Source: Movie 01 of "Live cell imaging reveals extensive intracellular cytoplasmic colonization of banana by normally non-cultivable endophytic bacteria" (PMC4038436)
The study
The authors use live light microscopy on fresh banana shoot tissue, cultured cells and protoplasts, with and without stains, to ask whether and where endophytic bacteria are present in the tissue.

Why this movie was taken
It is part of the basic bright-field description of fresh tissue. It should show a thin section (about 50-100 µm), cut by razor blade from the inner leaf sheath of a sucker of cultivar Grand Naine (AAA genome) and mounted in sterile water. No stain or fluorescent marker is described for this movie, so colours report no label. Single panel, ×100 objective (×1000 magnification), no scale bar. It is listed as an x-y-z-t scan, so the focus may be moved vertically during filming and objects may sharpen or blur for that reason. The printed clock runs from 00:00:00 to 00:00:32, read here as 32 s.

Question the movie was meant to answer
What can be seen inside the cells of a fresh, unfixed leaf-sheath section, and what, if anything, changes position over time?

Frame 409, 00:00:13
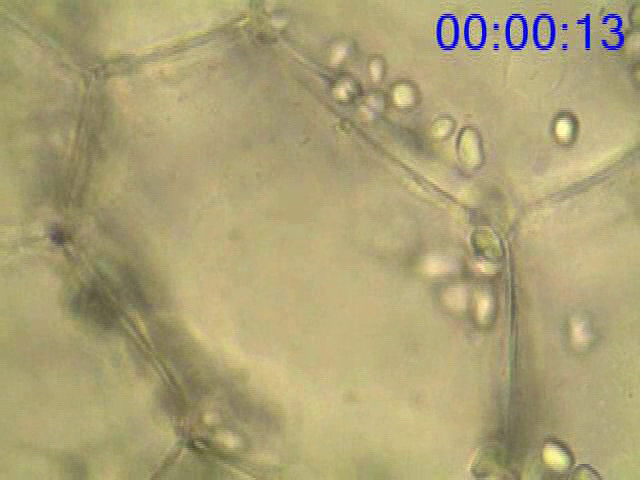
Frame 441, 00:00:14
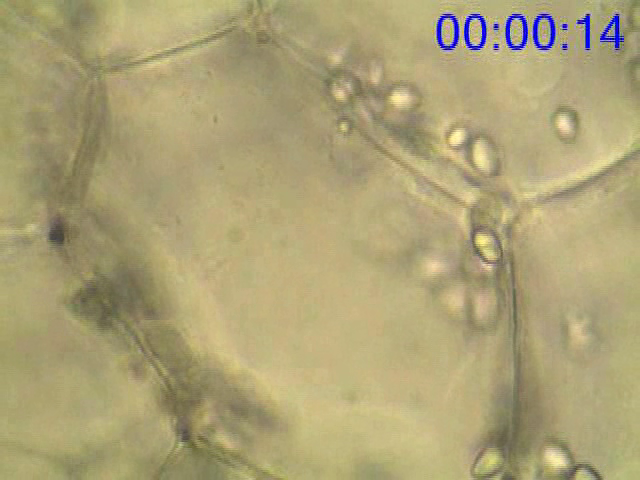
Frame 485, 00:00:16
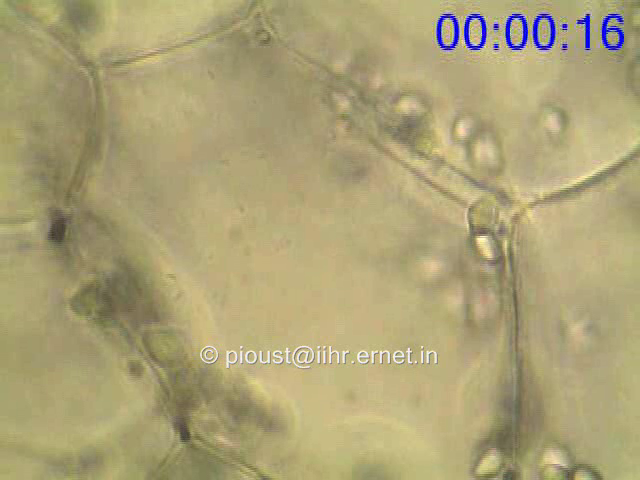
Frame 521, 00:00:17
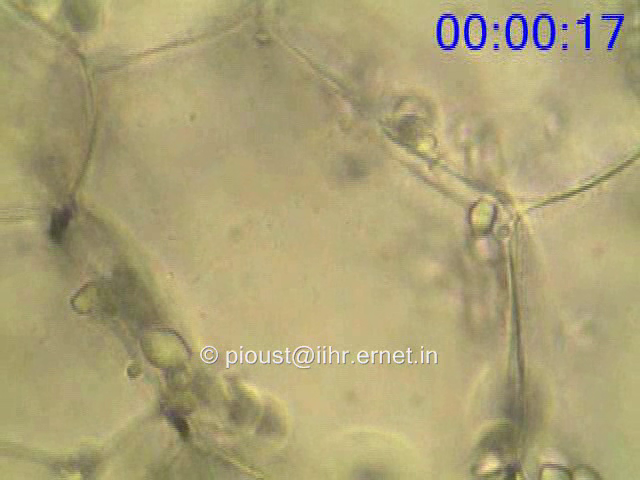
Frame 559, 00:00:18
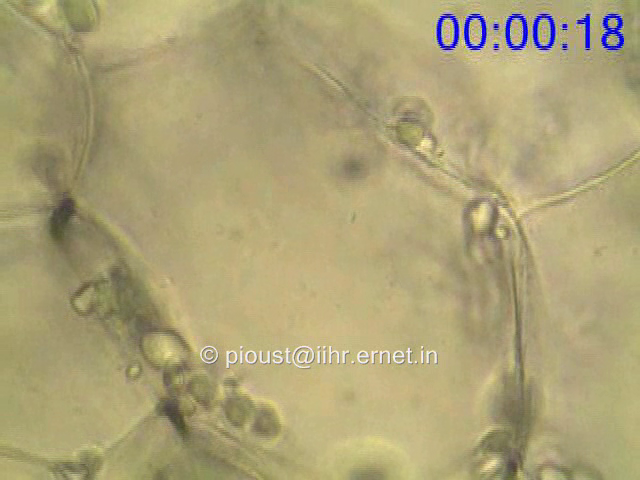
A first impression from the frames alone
Several distant organelles in one cell shift together within a fraction of a second, broadly toward one another, while the walls stay still. Seen: by 15-16 s the pair lies closer to the junction and the isolated body closer to the boundary than at the same focal depth at 7-9 s, while the walls and a granule on the central cell's side keep their places. The notes time the last common jump to about 14.9 s. Inference: the contents of one cell moved as a unit. That suggests a fluid or pressure pulse in a cut section, a shift of a shared cytoplasmic network, or release of tension in strands. Separate actin-myosin pulls explain the simultaneity less well. Later focus travel did not repeat it, so focusing alone is not a sufficient explanation.

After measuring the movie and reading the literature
One cell's contents jerk inward together
In one cell of a fresh banana leaf section, 9 of 11 tracked objects jerked, mostly inward, within about 0.3 seconds, while the walls and the tracked contents of neighbouring cells stayed put; the cause is untested.

Untested first: what caused this movement. The footage holds one event, in 1 cell of 1 movie, with focus being moved and no marker, drug or viability stain.

What is seen is clear. In the upper-right cell, bodies that look like plastids or starch grains lie in a row along a boundary, with one isolated body out in the cell. Between frames 445 and 449, at about 14.9 s, 9 of 11 tracked objects in that area moved 3 to 9 px. The isolated body went left, the pair near the junction up, the bodies further along right and down. All 8 control patches, on walls and in two other cells, moved 0.2 px or less per axis; sham windows gave at most 2.1 px. The difference map lights up in essentially this one cell. Six bodies timed frame by frame had all jumped at 447. Eight of the nine movers point broadly to one region (weighted cosine 0.87, P=0.0004, optimistic if neighbours are coupled). The ninth, at the frame edge, fits poorly, and a faint disk and a dark smear stayed still.

Artefacts are unlikely. The controls stay sharp-matched, and an abrupt focus step at 787 gave no sideways jump by eye. At 447 the bodies are at different fractions of their path and then settle, unlike a cut, although the overlaid clock cannot prove continuity.

The first reading merged three moves. The isolated body shifted outward at 381-391 during fast focus travel, the pair moved toward the junction at 429-437, and the joint jump followed. Only the last is joint. Depth-matched positions show that only the isolated body returned near its old place; the pair and the bodies further along ended elsewhere. That speaks against simple recoil of a stretched network, so I do not keep it.

Inference: opposite directions across one cell make bulk movement as a rigid unit or a plain current less likely, and a shared onset makes separate motors less likely. Contraction of a shared membrane or cytoplasmic layer fits best, at about 55%, including collapse in a wounded cell. A pressure pulse from cutting or focusing remains a serious rival.

No match was found in 5 other movies, one a bacterial culture; the search was not exhaustive. The paper calls plastids stationary and uses this movie for tiny motile particles; it notes that pressure sets granules moving. Figure 1, the only figure opened, shows another experiment. The nearest paper opened reports amyloplast saltation and a proposed vacuole tether. What is left as new is one sub-second joint jump, mechanism open.

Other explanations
1. Fluid or pressure pulse in a cut section or from the oil objective, about 25%. For: focus was being moved, the first move (381-391) coincides with fast focus travel, and the paper notes that coverslip pressure sets granules moving. Against: opposite directions across the cell, unmoved neighbours, low field-wide change at 447 (median 0.73). It could also be the trigger of a contraction.
2. Independent motor-driven jumps that coincide, about 10%. For: the pair's 429-437 move was its own. Against: six timed bodies jump by the same decoded frame.
3. Splice or missing footage, about 7%. For: the clock is an overlay and cannot prove continuity. Against: at 447 the bodies are at different fractions of their path, movement continues afterwards, frame-to-frame difference is ordinary, controls match.
4. Focus, drift or parallax, about 3%. For: several UR bodies also change sharpness around the jump, so part of the move may be in depth. Against: 8 of 8 controls still; an abrupt focus step at 787 gave no sideways jump by eye (not measured).

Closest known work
Nearest opened: PMC5181587 (passages). Arabidopsis amyloplasts make saltatory movements almost enclosed by vacuole membrane, and a vacuole-amyloplast tether is proposed. Same: sudden moves of plastids mechanically linked to the vacuole. Differs: 10 s sampling, individual tracks. Left as new: a sub-second, same-onset, mostly inward jump of several bodies in one cell; n=1, plastid identity unproven.
PMC13680970 (passages): tests contact-driven and flow-driven organelle motion; small organelles, no joint jump in the passages read.
PMC3466136 (passages): tonoplast rupture, then plasma membrane collapse about 20 min later in dying lace plant cells; much slower.
Not opened (search hits only): PMC1190192, PMC4411111 (vacuole membrane and strands); PMC4455319, PMC7912260, PMC8967353 (endophyte papers). The search was short and an older light-microscopy report could exist.

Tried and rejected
Against the reading: 2 of 11 objects in the UR area did not move; the right-edge body fits convergence poorly and was outside the fit; the pair fits only moderately; only 1 of 3 sudden moves is joint; 0 of 5 other movies show a match; only the isolated body retraced an earlier path, so general elastic recoil was dropped. At 381-391 walls and granule also gave apparent shifts (up to about 6 px for walls, poor match for the granule), focus-linked, so that first move is less secure.
Methods: first kymograph lines misplaced, redone; chained tracker slips on wall patches, so event displacements come from direct before/after matching; block search lists many focus-linked shifts and is not used to count events; frame 787 is refocusing. The reader's point that later focus travel did not repeat the jump has little weight: by the overview sheets, later travel went to other depths.
Not run: whole-movie convergence search in the other movies, movies 7-10, any cause test.

